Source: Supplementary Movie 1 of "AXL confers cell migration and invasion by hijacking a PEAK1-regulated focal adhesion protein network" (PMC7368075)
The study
The authors examine signalling by the receptor tyrosine kinase AXL in human triple-negative breast cancer cells, and test whether it has a role in the behaviour of focal adhesions, the sites where cells attach to the surface beneath them.

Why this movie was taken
It compares live cells with and without R428, a drug that inhibits AXL. MDA-MB-231 cells express GFP-tagged paxillin (green), used as a focal adhesion marker. Cells were plated on fibronectin-coated glass. Top panel, labelled DMSO: control. Bottom panel, labelled R428: cells treated with 1 µM R428 for 1 h beforehand and kept in it during imaging. Spinning disk confocal, one image per minute for about 30 min; the printed clock reads 01 min in the first frame and 29 min in the last. Scale bar 20 µm. A white arrowhead drawn by the authors is present in the bottom panel in the last frame; the movie's caption does not explain it, but in the related figure arrowheads mark an adhesion that was followed over time.

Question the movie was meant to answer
How do paxillin-marked focal adhesions behave over time in control cells and in cells with AXL inhibited, and do the two differ?

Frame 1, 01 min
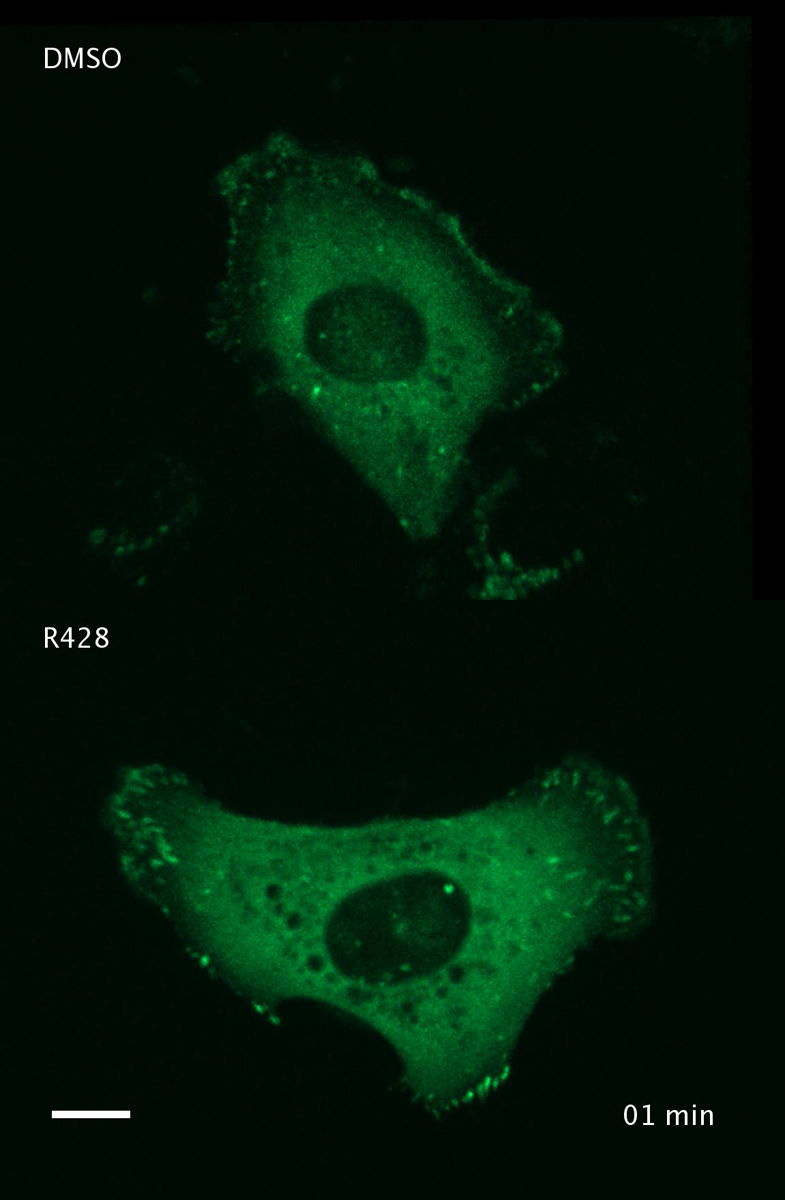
Each MDA-MB-231 cell grips fibronectin through integrins, whose cytoplasmic tails recruit paxillin and other adaptors that link them to actin. Adhesions typically arise as small nascent complexes under a protruding lamellipodium. Most dissolve within minutes, while some elongate along actin bundles under myosin tension; migration depends on disassembling them as well as building them. Paxillin-GFP reports both pools, the adhesion-bound plaques and a diffuse cytoplasmic reserve that is largely kept out of the nucleus. The experiment asks whether AXL kinase activity influences this turnover, so the fate of individual plaques over the next half hour matters more than their number now.

The control cell carries mostly small, dot-like adhesions along a broad, ruffled margin and tapers to a narrow end opposite, suggesting a front and a rear. The R428 cell, already inhibited for about an hour, is stretched between three anchored corners with concave, adhesion-poor edges between them, a shape consistent with contractile tension. Its plaques are longer and more distinct, pointing roughly inward at the two wide lobes and packed along the lower tip. That could reflect slower disassembly, but also cell-to-cell variation, expression level or focal plane; one still frame cannot give lifetimes. Round paxillin-free vacuoles surround its nucleus; their cause is unclear.

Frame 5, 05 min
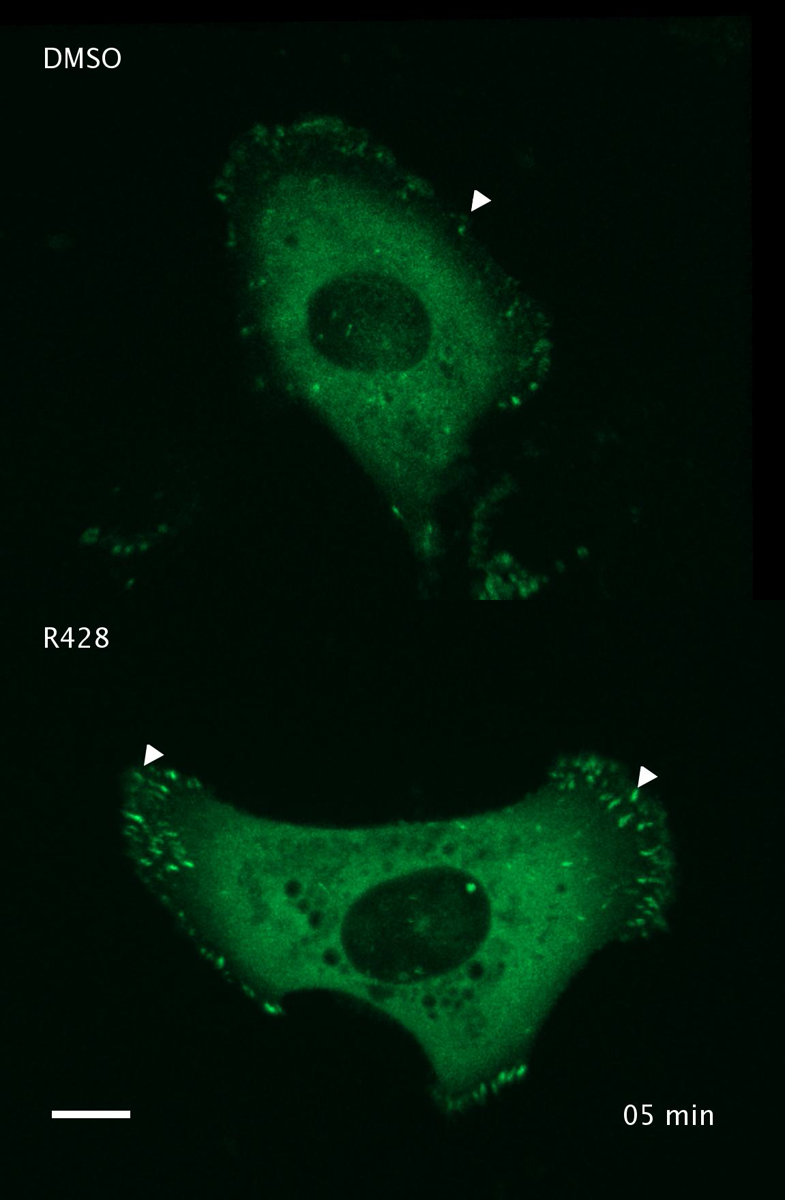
In the control cell the margin is remodelling: the ruffle along one side of the front collapses and that flank edge draws in, while the broad leading end pushes about 4 µm outward over a fresh row of small paxillin dots. That fits nascent adhesions forming under a spreading lamellipodium. The authors mark one adhesion on the side lobe from 02 to 04 min, then by 05 min mark a different small one further along the front. The first was probably short-lived, although its loss is hard to confirm at this contrast.

In the R428 cell, new adhesions still assemble, so AXL inhibition has not blocked their formation. The one marked in the lobe nearer the clock is barely detectable at the edge at 02 min. By 05 min its paxillin signal above background has risen nearly fourfold and it is a short plaque about 3 µm long, consistent with maturation along tensed actin. A second is marked in the opposite lobe from 04 min. Growth alone does not show slower turnover; that depends on when these plaques dissolve. Anchored plaques in every part of the cell shift by the same 3 to 4 µm as the nucleus, so this movement is mostly stage drift and says little about migration.

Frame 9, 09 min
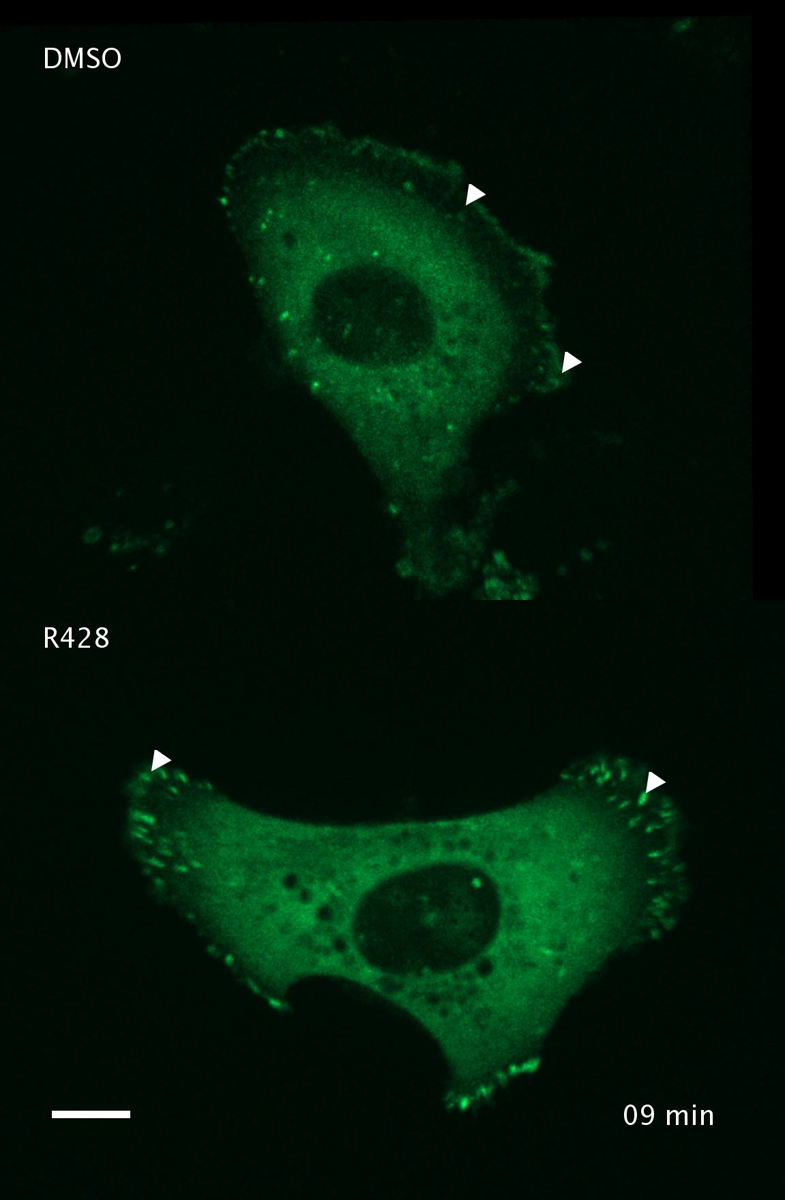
The control cell is replacing its adhesions as its front reorganises. From 06 min a lamellipodium sweeps out along the flank between the leading end and the side lobe, filling the former dip with a thin paxillin-rich rim. Many dots present at 05 min under the front and in the side lobe have faded by 09 min, consistent with nascent adhesions dissolving before they mature, although ruffling can lift membrane out of focus. The edge has advanced past the marked front adhesion, now only a faint dot; another is marked in the side lobe from 08 min. A paxillin-containing flap also opens at the tail, or belongs to a neighbour.

In the R428 cell the marked plaque nearer the clock is brightest at about 07 min and stays compact, at least seven minutes after it appeared. The one marked in the opposite lobe is dim and hard to tell from the ruffling rim. Plaques at the lower tip thicken and partly merge, probably under sustained tension. Turnover is not abolished, since the opposite lobe loses some of its plaques. Plaques throughout the cell keep shifting together, which is stage drift; relative to them the nucleus has moved only about 3 µm, away from the lower tip, as the concave edge beside that tip draws in.

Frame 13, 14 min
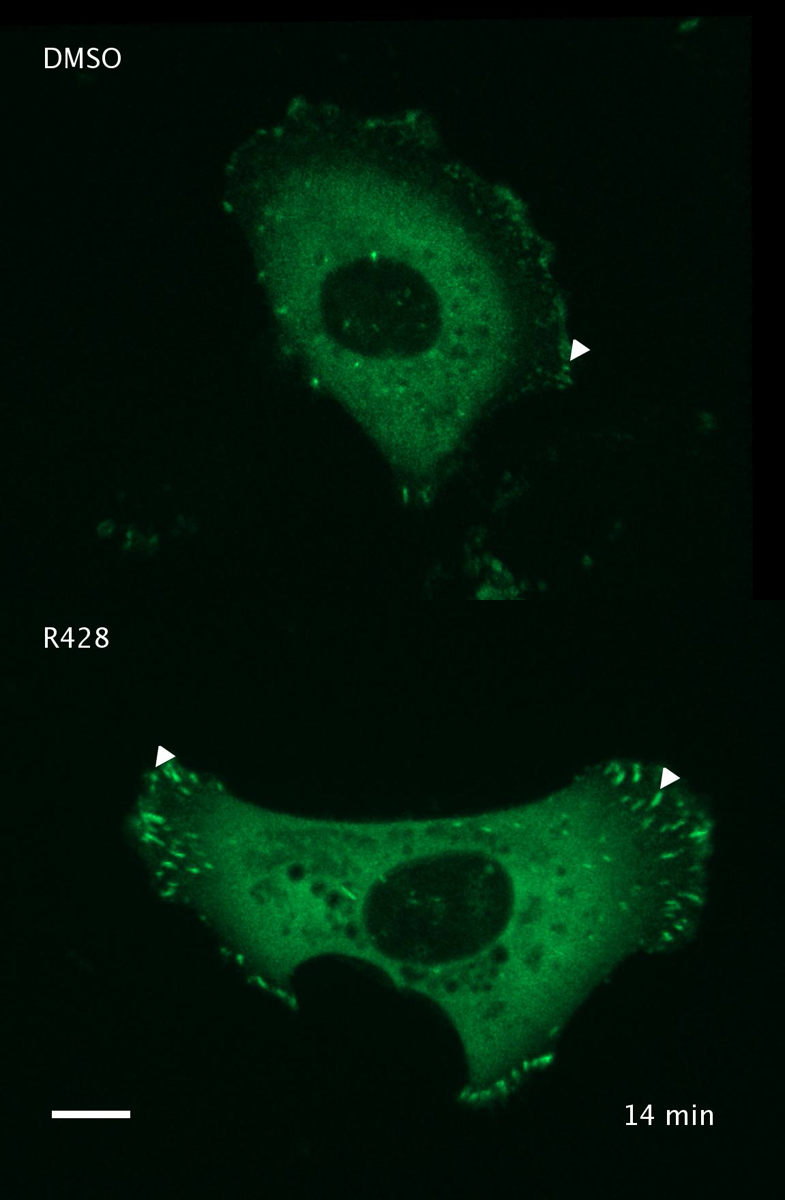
The control cell is withdrawing its rear while its front keeps probing. Between 11 and 13 min the flap at the tail disappears, leaving a narrow tip with a few short, aligned plaques that probably hold the retracting rear under tension. The earlier leading margin breaks into new ruffles and pushes out further than the nucleus shifts. The authors stop marking the front adhesion by 13 min, consistent with its disassembly, and mark only one in the side lobe. No distinct dot is visible at that side-lobe site at 11 min, so this may be a new adhesion and not the one marked earlier.

In the R428 cell, the lobe nearer the clock spreads outward and lays down new plaques ahead of the marked one, so inhibition has stopped neither protrusion nor assembly; drift alone does not explain this advance. The marked plaque has lengthened to about 4 µm and is only moderately dimmer than at 09 min, about 12 min after it appeared, and the lower tip's plaques persist. Fine paxillin streaks sharpen beneath the cell body and nucleus, possibly central adhesions; a nuclear spot and the haze over the nucleus fade together, so focus has moved lower, which could also sharpen plaques.

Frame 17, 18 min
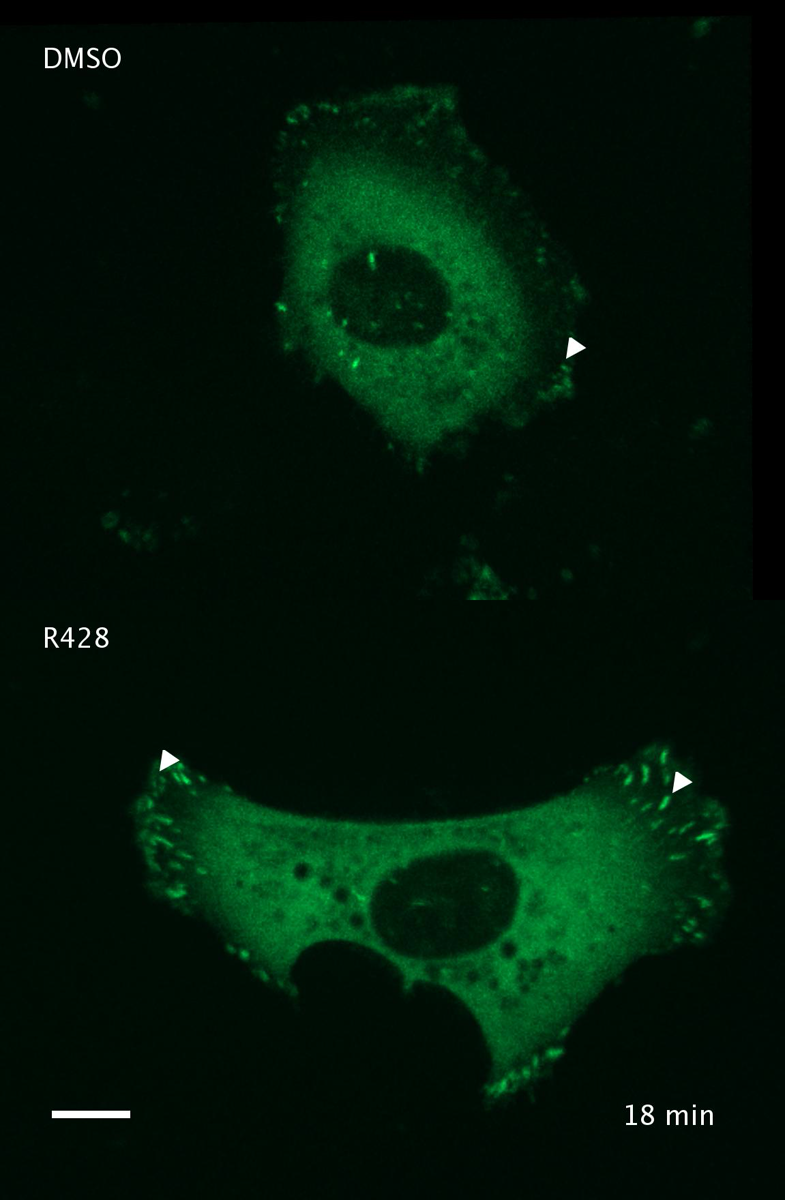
The control cell now pulls in one shoulder of its front and its rear, while the remaining front pushes into a narrower, flat-edged protrusion. Dots along the withdrawing shoulder fade or move inward with the margin, and the aligned plaques at the tail tip largely disappear as the tip retracts, consistent with rear release. The flank's bright rim at 15 min breaks into scattered dots by 17 min. A marked adhesion remains in a small cluster in the side lobe, so not every control adhesion is short-lived. As the nucleus slides forward over a paxillin dot that was already in place, the dot lengthens into a rod.

In the R428 cell, the marked plaque in the lobe nearer the clock persists about 16 min after appearing, while a new point protrudes past it at 16 min and gains its own plaques. Other plaques in that lobe thin out, so turnover continues selectively. The lower tip's plaque row shortens from one end: plaques beside the withdrawing concave edge move inward, while those at the far end hold their place. That suggests sliding or loss under tension at the retracting side. The concave edge draws in around a small cusp, perhaps a remaining tether. Some fine streaks in the cell body fade from 15 min, but one beside the nucleus and those beneath it remain, so only part of this central population was transient or lost to focus.

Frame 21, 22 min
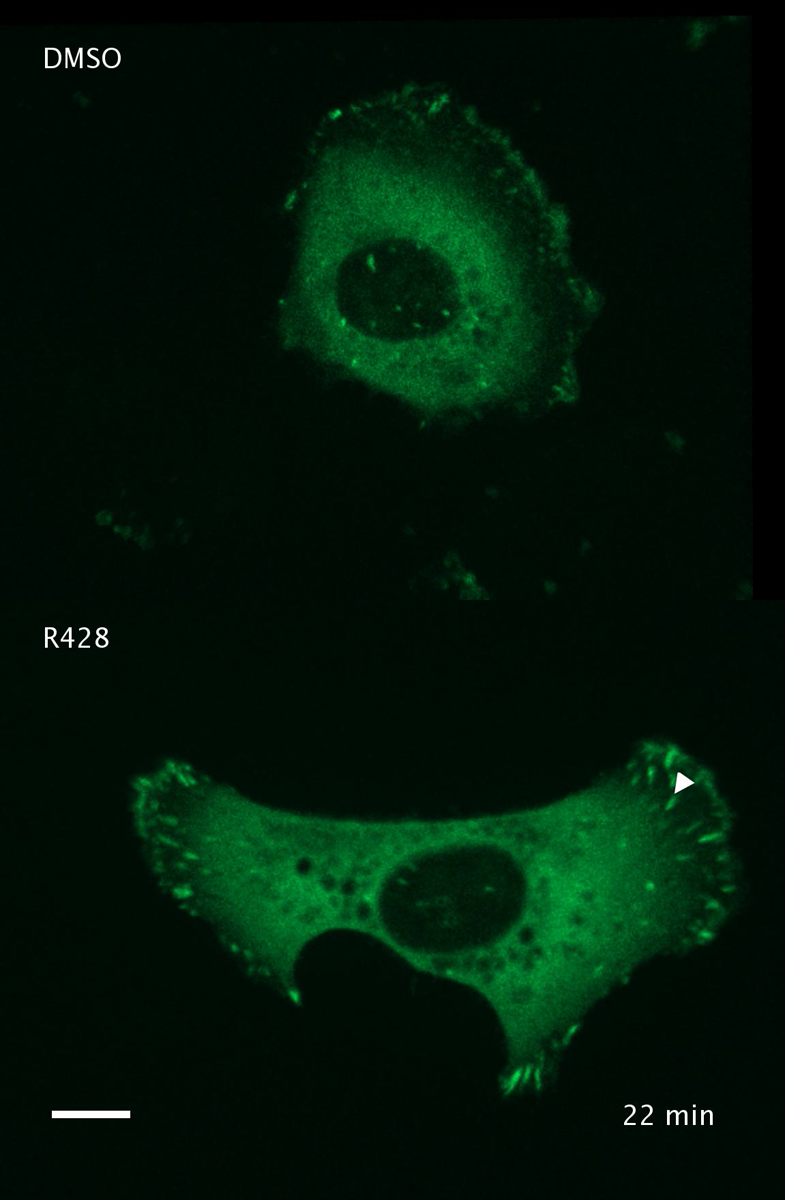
The control cell finishes pulling in its rear and shifts protrusion to its flank. The tail tip holds one bright adhesion at 20 min that fades by 22 min as the rear rounds up, consistent with release under contraction. Along the flank, scattered dots give way from 20 min to a dense paxillin rim on an advancing edge, probably a new lamellipodium with nascent adhesions. The paxillin rod beneath the nucleus stays nearly put while the nucleus moves over it, so it is probably a substrate-anchored adhesion. Its site has held paxillin since 01 min, so control cells also keep stable adhesions. The side-lobe mark is gone at 22 min, but its cluster remains, so disassembly is uncertain.

In the R428 cell, the lower tip reorganises: from 19 min its spread row of plaques gathers into a compact set of inward-pointing streaks, consistent with rear plaques realigning or sliding under tension as the concave edge withdraws. The cusp on that edge lets go by 21 min, leaving a smooth arc and a faint strand, supporting a tether. The plaque at the neighbouring corner, bright earlier and dim from about 16 to 19 min, brightens again from 20 min, before the cusp has fully gone, so load transfer is possible but not shown. The opposite lobe's mark disappears by 21 min, while the plaque nearer the clock has about half its peak contrast but is still there, about 20 min after appearing.

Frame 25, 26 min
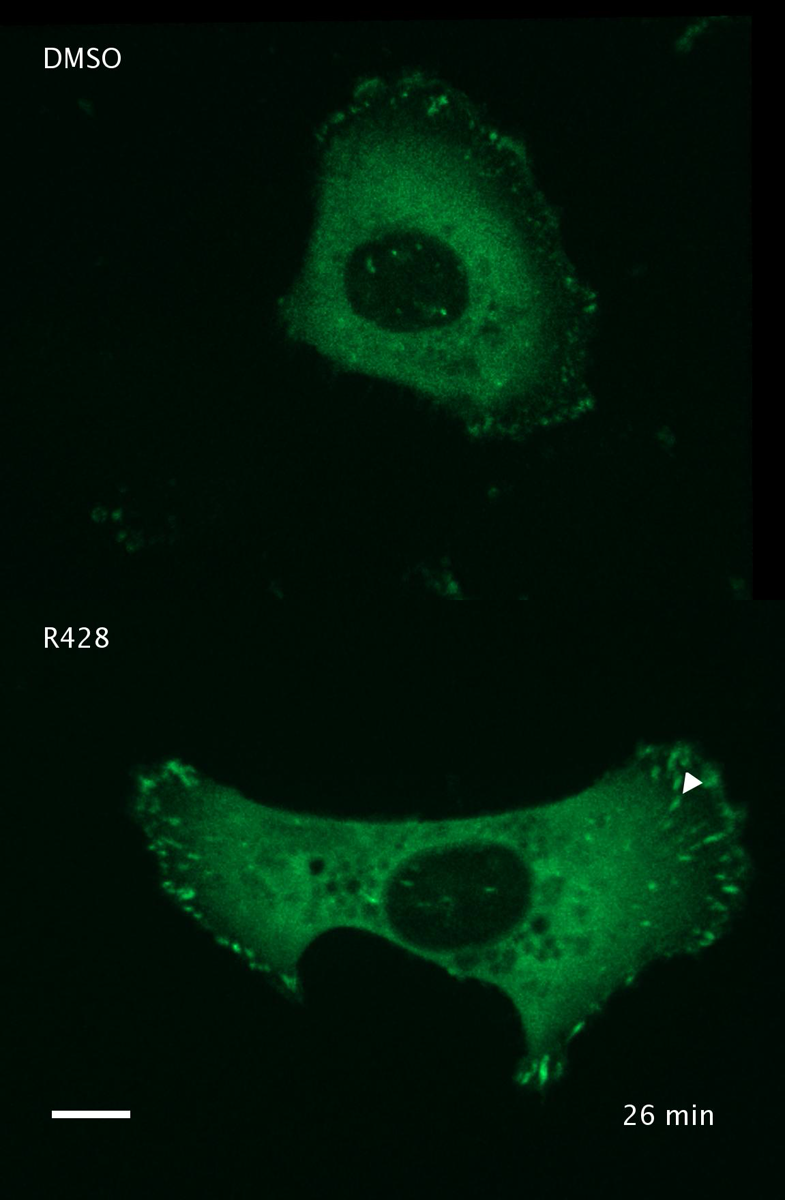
The control cell keeps rebuilding its adhesions as protrusion moves around its margin. The dense paxillin rim along the flank breaks into separate dots by 24 min. From 23 min the neighbouring corner pushes out a thin lamella along the former rear and lays down a row of fresh dots, probably nascent adhesions. On the opposite side, a small adhesion outside the main cell body fades between 22 and 25 min as the edge draws in and straightens, consistent with disassembly during retraction. The rod beneath the nucleus persists but is dimming, so peripheral turnover coexists with longer-lived, though not permanent, central attachment.

The R428 cell changes less overall. Its marked plaque is still discernible about 24 min after appearing, at less than half its peak contrast but little shorter, supporting long survival at this site without proving slower disassembly generally. The lower tip stays narrow after its plaques crowd into a cluster roughly 10 to 13 µm across by 23 min, and the adjoining arc moves in only slightly further. The corner plaque dims again from 23 to 25 min. It has now risen and fallen twice, so its brightness does not simply track the cusp's release.

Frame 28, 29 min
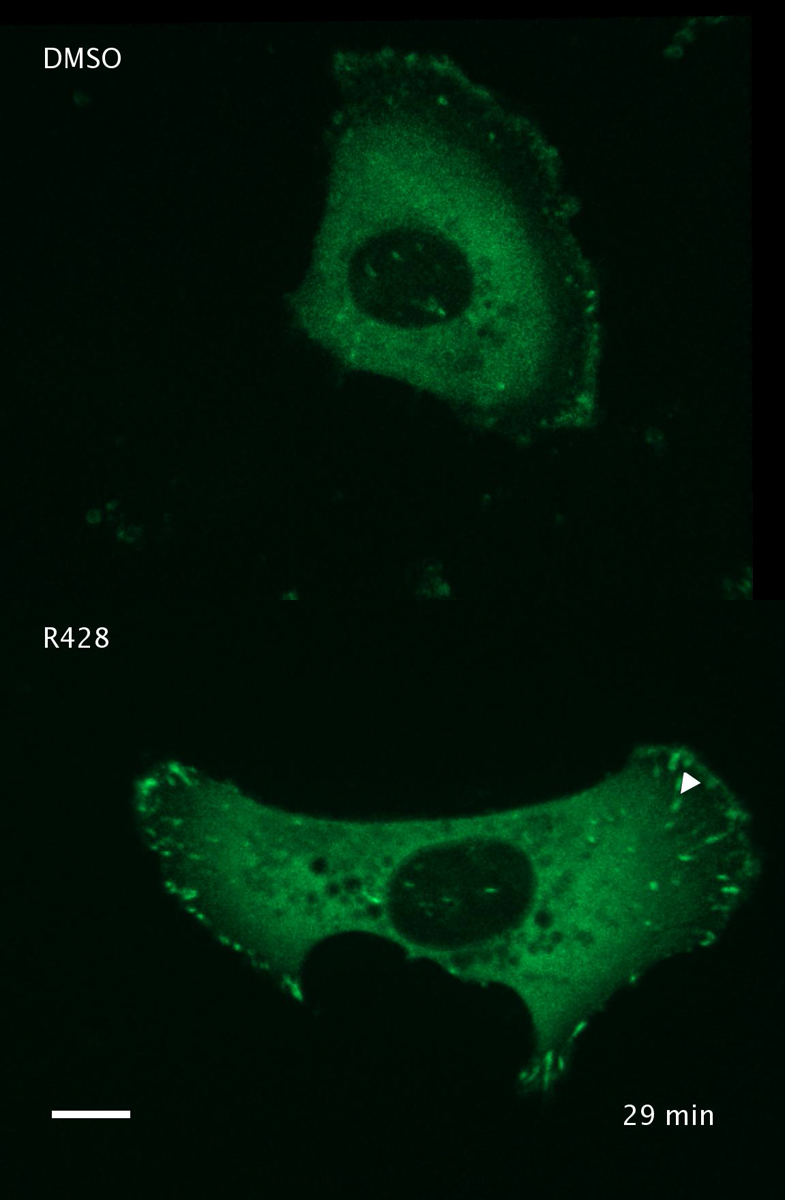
The control cell spreads a nearly continuous lamellipodium around its front and flank while clearing older adhesions behind it. The leading end advances 5 to 6 µm, much further than the nucleus, and some bright dots beneath it fade as the thin lamella widens. The fresh dots along the former rear have mostly faded by 29 min, consistent with rapid turnover, while paxillin gathers at the neighbouring corner. The large rod beneath the nucleus is now faint, though smaller ones remain, so even a control adhesion that lasted most of the movie is being dismantled or leaving focus.

The R428 cell holds its three-cornered shape, with only modest advance at the lobe nearer the clock. Its marked plaque remains detectable about 27 min after appearing, and the lower-tip plaques stay as short, inward-pointing streaks, probably still bearing tension. The corner plaque brightens again, trailing a strand at 27 to 28 min that shortens by 29 min, probably another bout of edge retraction. Overall, peripheral plaques persist longer here despite continuing assembly and some loss. That fits AXL activity promoting adhesion disassembly, perhaps through downstream adhesion signalling, but one cell per condition cannot establish the effect or mechanism.

